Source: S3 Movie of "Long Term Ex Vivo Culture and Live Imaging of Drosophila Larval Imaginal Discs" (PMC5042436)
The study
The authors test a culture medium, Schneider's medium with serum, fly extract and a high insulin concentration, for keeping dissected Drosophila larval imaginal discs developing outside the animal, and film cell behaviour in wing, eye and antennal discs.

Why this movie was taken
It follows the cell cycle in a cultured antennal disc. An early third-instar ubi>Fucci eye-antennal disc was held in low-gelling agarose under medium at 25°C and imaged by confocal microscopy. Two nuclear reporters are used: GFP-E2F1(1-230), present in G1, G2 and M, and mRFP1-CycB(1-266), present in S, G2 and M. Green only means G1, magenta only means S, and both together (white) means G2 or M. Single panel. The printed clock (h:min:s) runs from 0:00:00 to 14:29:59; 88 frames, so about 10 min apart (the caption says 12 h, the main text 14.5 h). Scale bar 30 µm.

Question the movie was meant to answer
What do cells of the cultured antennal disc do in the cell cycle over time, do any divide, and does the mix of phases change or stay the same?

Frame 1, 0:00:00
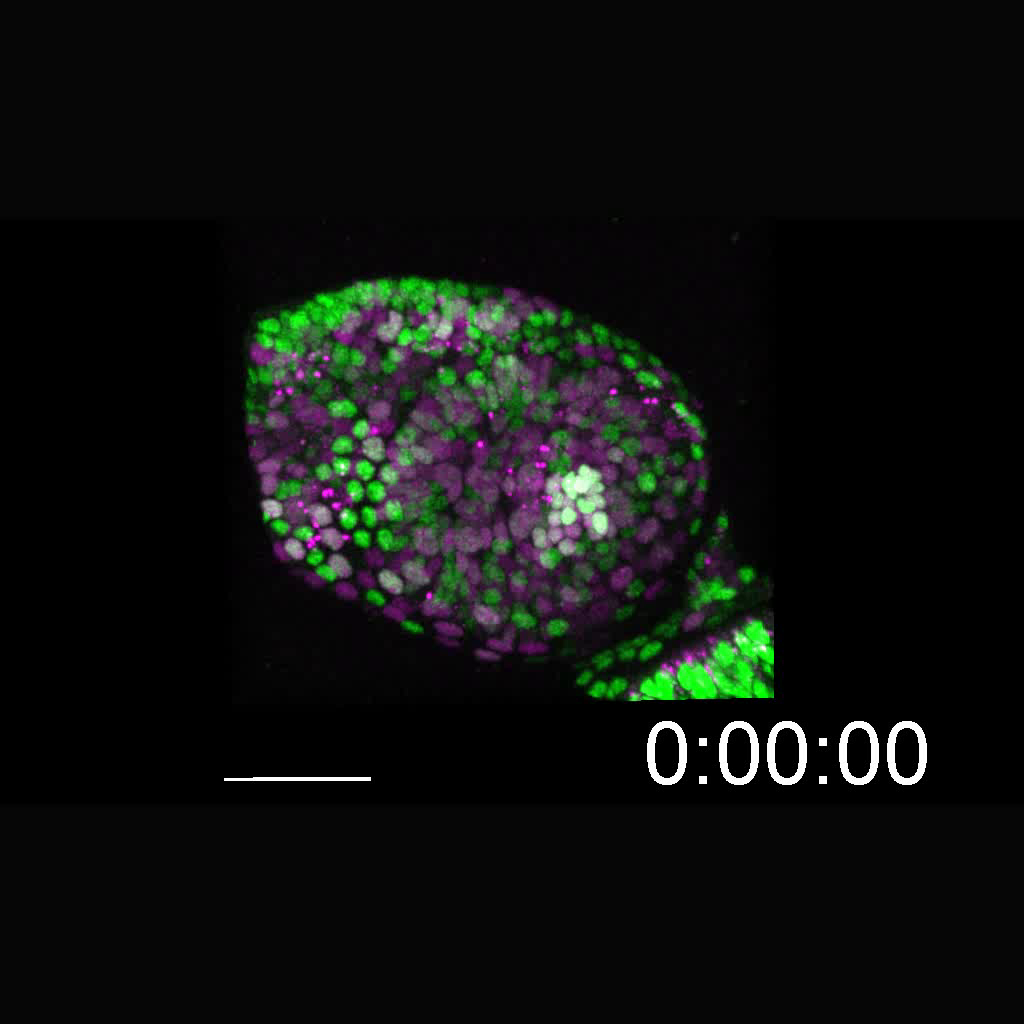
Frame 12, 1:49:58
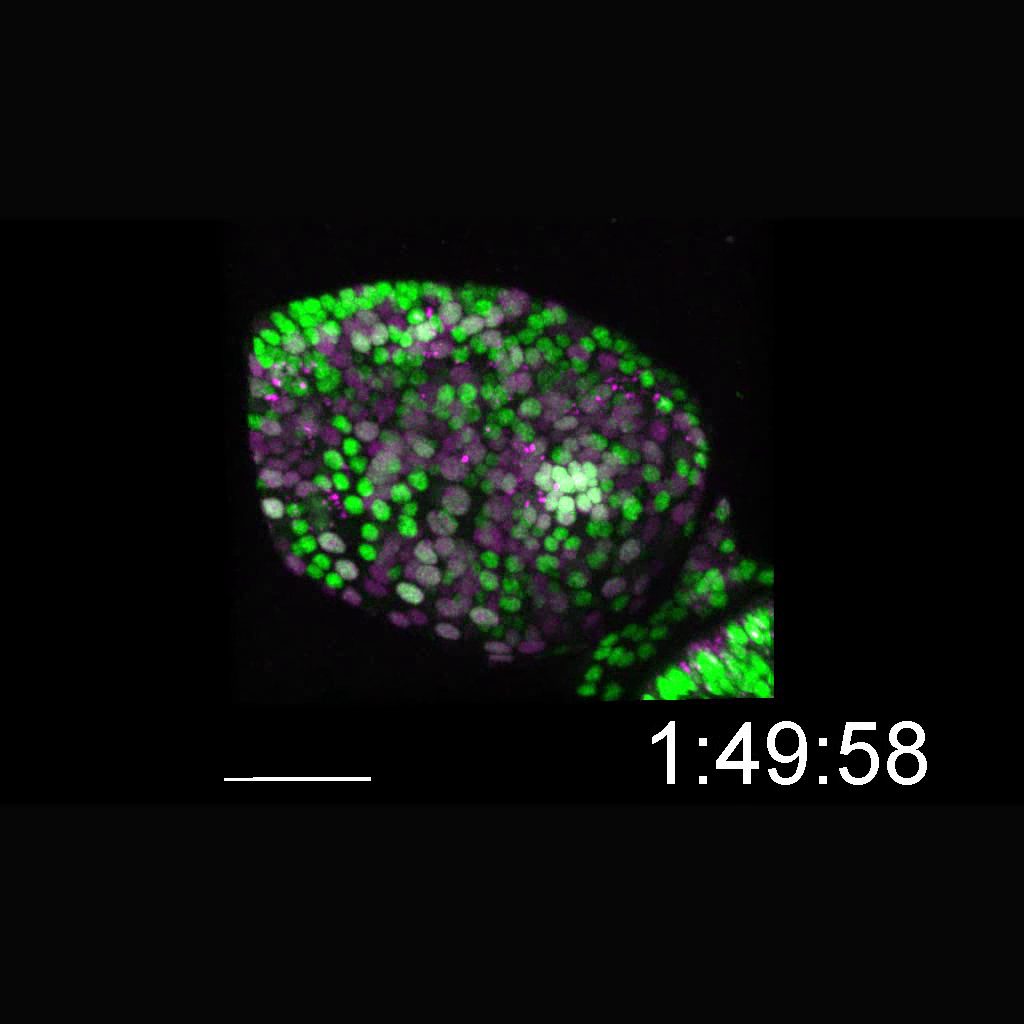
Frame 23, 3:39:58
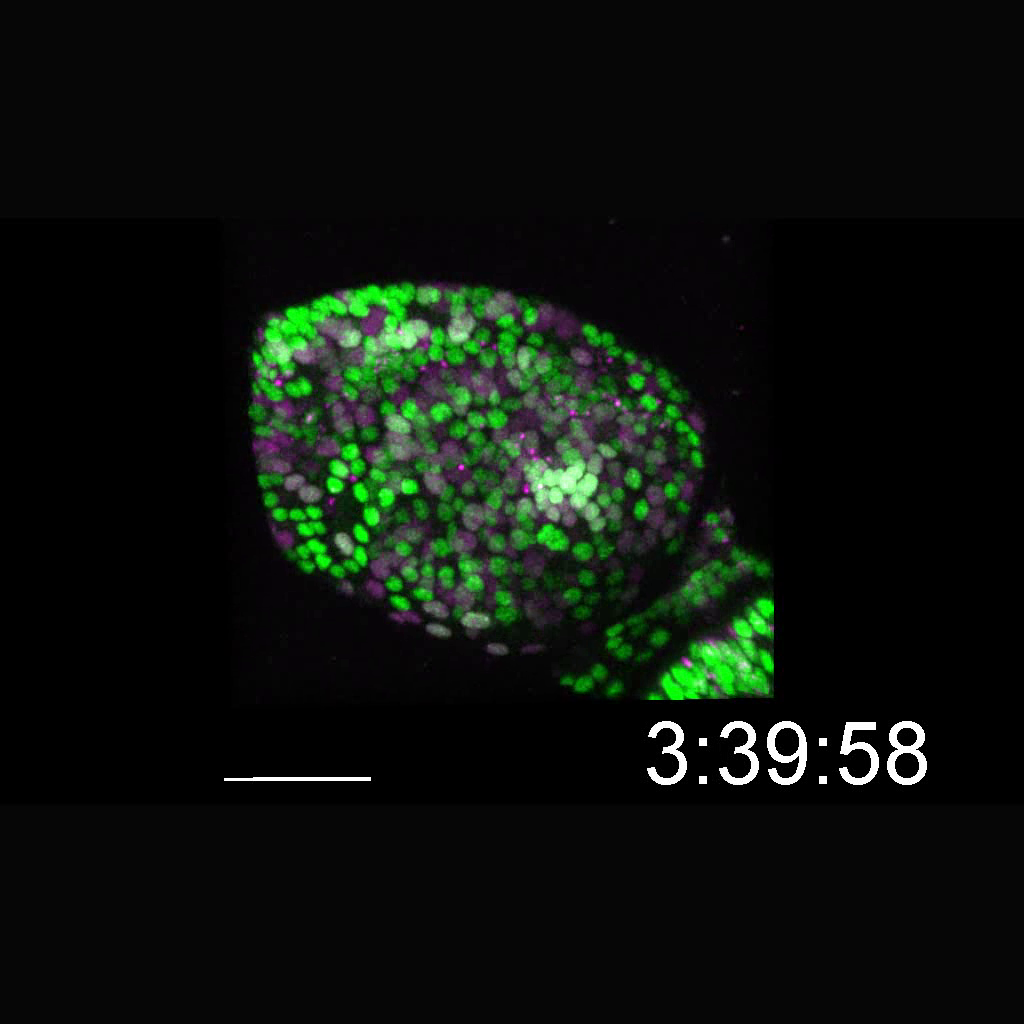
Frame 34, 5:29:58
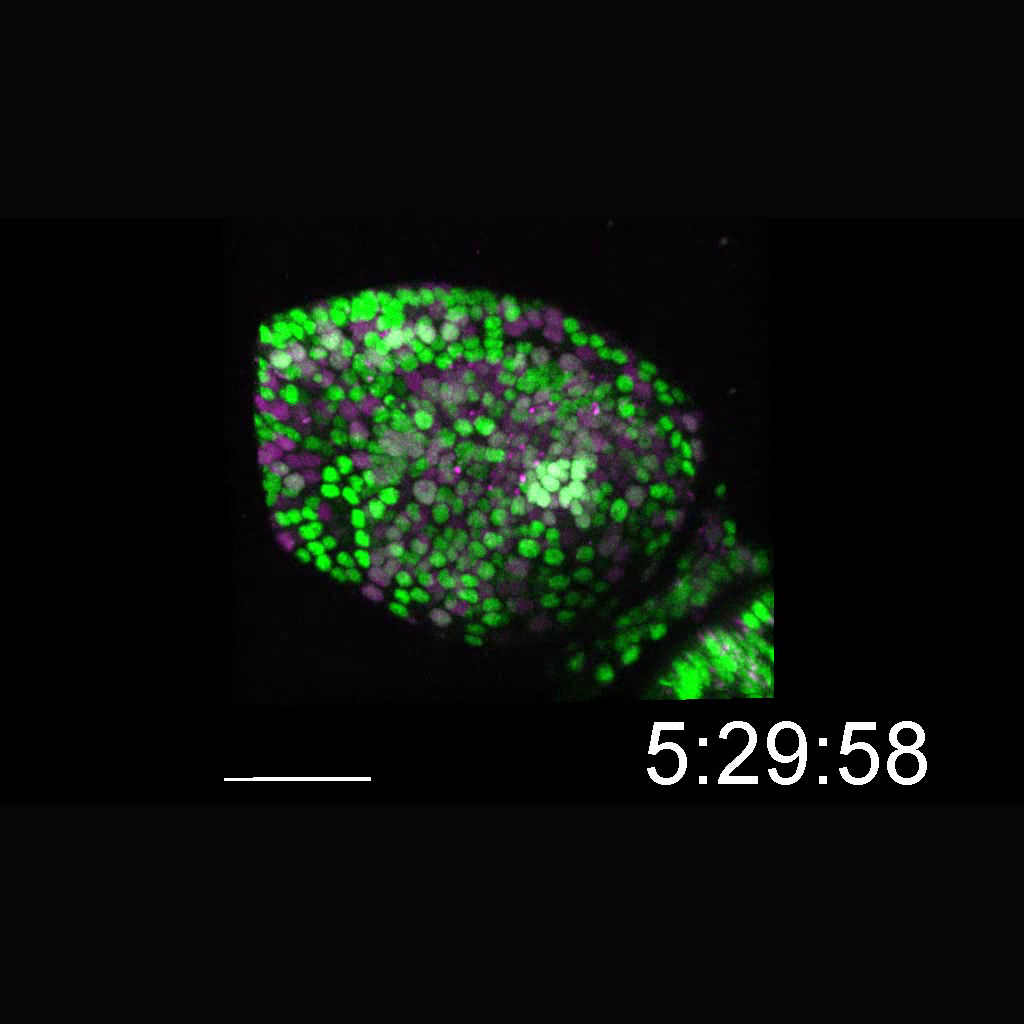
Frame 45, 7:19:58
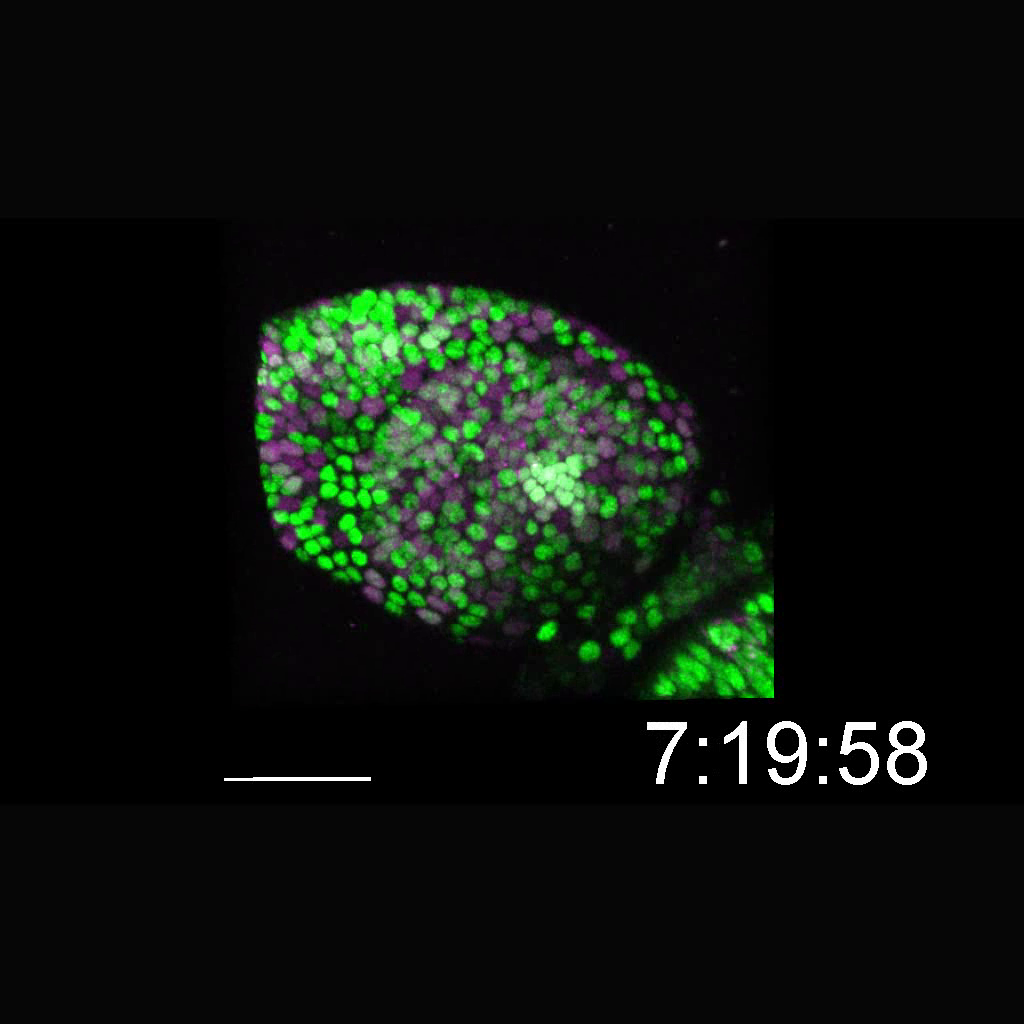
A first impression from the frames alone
The G2-held cluster predates culture, and its nuclei become smaller, tighter and dimmer in CycB without dividing as a group. Seen: the cluster is already the brightest double-positive group at time 0 and keeps both reporters to 14:30. Its nuclei start large and overlapping and end as a denser array of smaller, well-separated nuclei, with more of them resolved. CycB dims relative to GFP-E2F1. Apart from the two early edge divisions, no joint return to G1 is seen. Inference: a stable reporter builds up the longer a cell stays in a permissive phase, so this brightness at time 0 suggests a G2 hold that began in the larva and was not caused by culture. The later shrinkage and ordering could be apical alignment or early differentiation of a sensory or other specialised group. A depth shift could produce part of it. The identity is a guess.

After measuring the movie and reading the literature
A bright antennal cell cluster lingers in G2
In one cultured fly antennal disc, about 11 to 14 packed nuclei are the brightest ones carrying both cell-cycle markers when filming starts; the group shows no joint reset in 14.5 hours, while its nuclei look about 15% smaller and fade nearly to the level of the disc.

Three tests this claim needs could not be run on a projected movie of one disc: nuclear volume, DNA content or pH3, and an uncultured disc. Individual nuclei were not tracked either. What follows is about one group of 11-14 nuclei in one disc.

A compact group carrying both cell-cycle reporters stands out on the eye-disc side of centre in the first frame, at about three times the disc mean in both channels. It is the brightest double-positive patch in 74 of 88 frames: all of the first 67, but only 7 of the last 21. By the end its brightness hardly exceeds the next persistent patch, though its compact pattern remains visible. So it predates the movie and persists, while its lead fades.

Median projected diameter falls 15% in the group and 5% in double-positive nuclei elsewhere. A second measure agrees, but in red the control also narrows by 22%, and a third, noisier one shows no fall in green. Early green is clipped and early nuclei overlap, both of which inflate size. Spacing shows no trend. More nuclei are resolved late (11 to 14), but so they are elsewhere (88 to 123), and the CycB/GFP ratio falls further outside the group. The part special to the group is absolute dimming, 30% in red, while nuclei elsewhere hold red and gain green.

No joint return to G1 was seen. The early edge divisions are doubtful, because the objects stay white, unlike the paper's green daughters. From the paper's 39 mitoses among 444 cells and 17-23% in G2/M, an average G2 cell waits 28-38 h, so 11-14 cells should give four to seven divisions. Zero would be unlikely (0.001-0.015); two or fewer would not (0.03-0.21). A hold is favoured, not proven, and slow G2 is ordinary in this culture.

That brightness records time in G2 is weak, since the group fades. Bleaching, promoter output and depth remain untested. Frame 1 follows dissection and mounting, so a start in the larva is an inference.

The paper pools phases over the disc and maps nothing. None of the three other movies opened can test the point. The nearest known case is the tracheoblast G2 pause, where cells grow; G2 stalls also occur in wing discs. What is left as new is the place, and a smaller look that projection may explain. Raw stacks, and uncultured discs stained for pH3, Atonal, Senseless and Distal-less, would decide it.

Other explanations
These overlap, so the odds do not add to 100%.

1. Projection, overlap or depth change as the main cause of shrinkage and separation (about 60%). For: resolved counts rise 39% elsewhere; the red control width narrows 22%; early green is clipped; early nuclei overlap. Against: segmented nuclei elsewhere shrink only 5%, and unclipped red narrows more in the cluster, 37%. Untested: needs the z-stack.

2. Unseen asynchronous divisions or exchange of cells (about 20%). For: 11 to 14 nuclei with flat summed area; nuclei not tracked; 10-min steps. Against: mitosis should give green daughters (Fig 3E) and no such pair was seen inside the group.

3. Bleaching of long-lived reporter as part of the dimming (about 35%). For: an unreset pool bleaches most; the authors suspect an effect of long laser exposure. Against: nuclei elsewhere keep their red, though that pool turns over. Untested.

4. Stress or damage G2 stall through JNK (about 15%). For: wounding gives a G2-dominated profile by 6 h (PMC6389326); magenta debris-like spots lie beside the group. Against: bright already in frame 1 and compact. Untested.

5. High ubi-promoter output or slow reporter turnover rather than a phase hold (about 20%). For: both channels raised equally at the start. Untested.

6. An ordinary slow G2 in a slowly cycling cultured disc (about 30%). For: mean G2 stay 28-38 h by the paper's counts. Against: does not explain the compact bright grouping at the start.

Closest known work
Nearest: PMC5953539 (opened). Tracheoblasts, double-positive with Fucci reporters, pause in G2 for about 48-56 h in the larva, with DNA content checked; it also reviews G2 arrest in sensory precursors and histoblasts. Same: a G2 hold read as double-positive. Differs: other tissue, and those cells grow while these look smaller. Left as new: only the place, a compact group of 11-14 nuclei in one early-L3 antennal disc, and its smaller look, which may be projection.
PMC6389326 (opened): JNK-linked G2 stalling in wing discs with the ubi-Fucci reporters, plus natural G2 patterns in the peripodium and at the DV boundary. Differs: wing, mostly damage; no antennal cluster in the passages read.
PMC3961188 (opened): Emc/Da control string; wing-margin cells G2-arrested. Differs: wing.
PMC2851588 (opened): cato in chordotonal lineages; no early antennal G2 cluster in the passages read.
PMC5155522 (not opened; abstract): ecdysone-linked G2 arrest in early pupal wing. Zielke 2014 (Fly-FUCCI) was not returned by a check and not read.

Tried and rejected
First segmentation script failed on an attribute name, rewritten; a persistence script ran out of memory, rerun cropped in a check. Blob-scale size was noisy in crowded nuclei and did not show shrinkage in green; it is kept as contrary evidence. Rejected: a cluster-specific fall of CycB relative to GFP (the ratio falls more elsewhere); a cluster-specific rise in resolved nuclei (as large elsewhere); tighter packing (no spacing trend); a confident early edge division; brightness as a clock of time in G2. Eight literature searches, titles and abstracts of open papers only, found no report of this cluster.

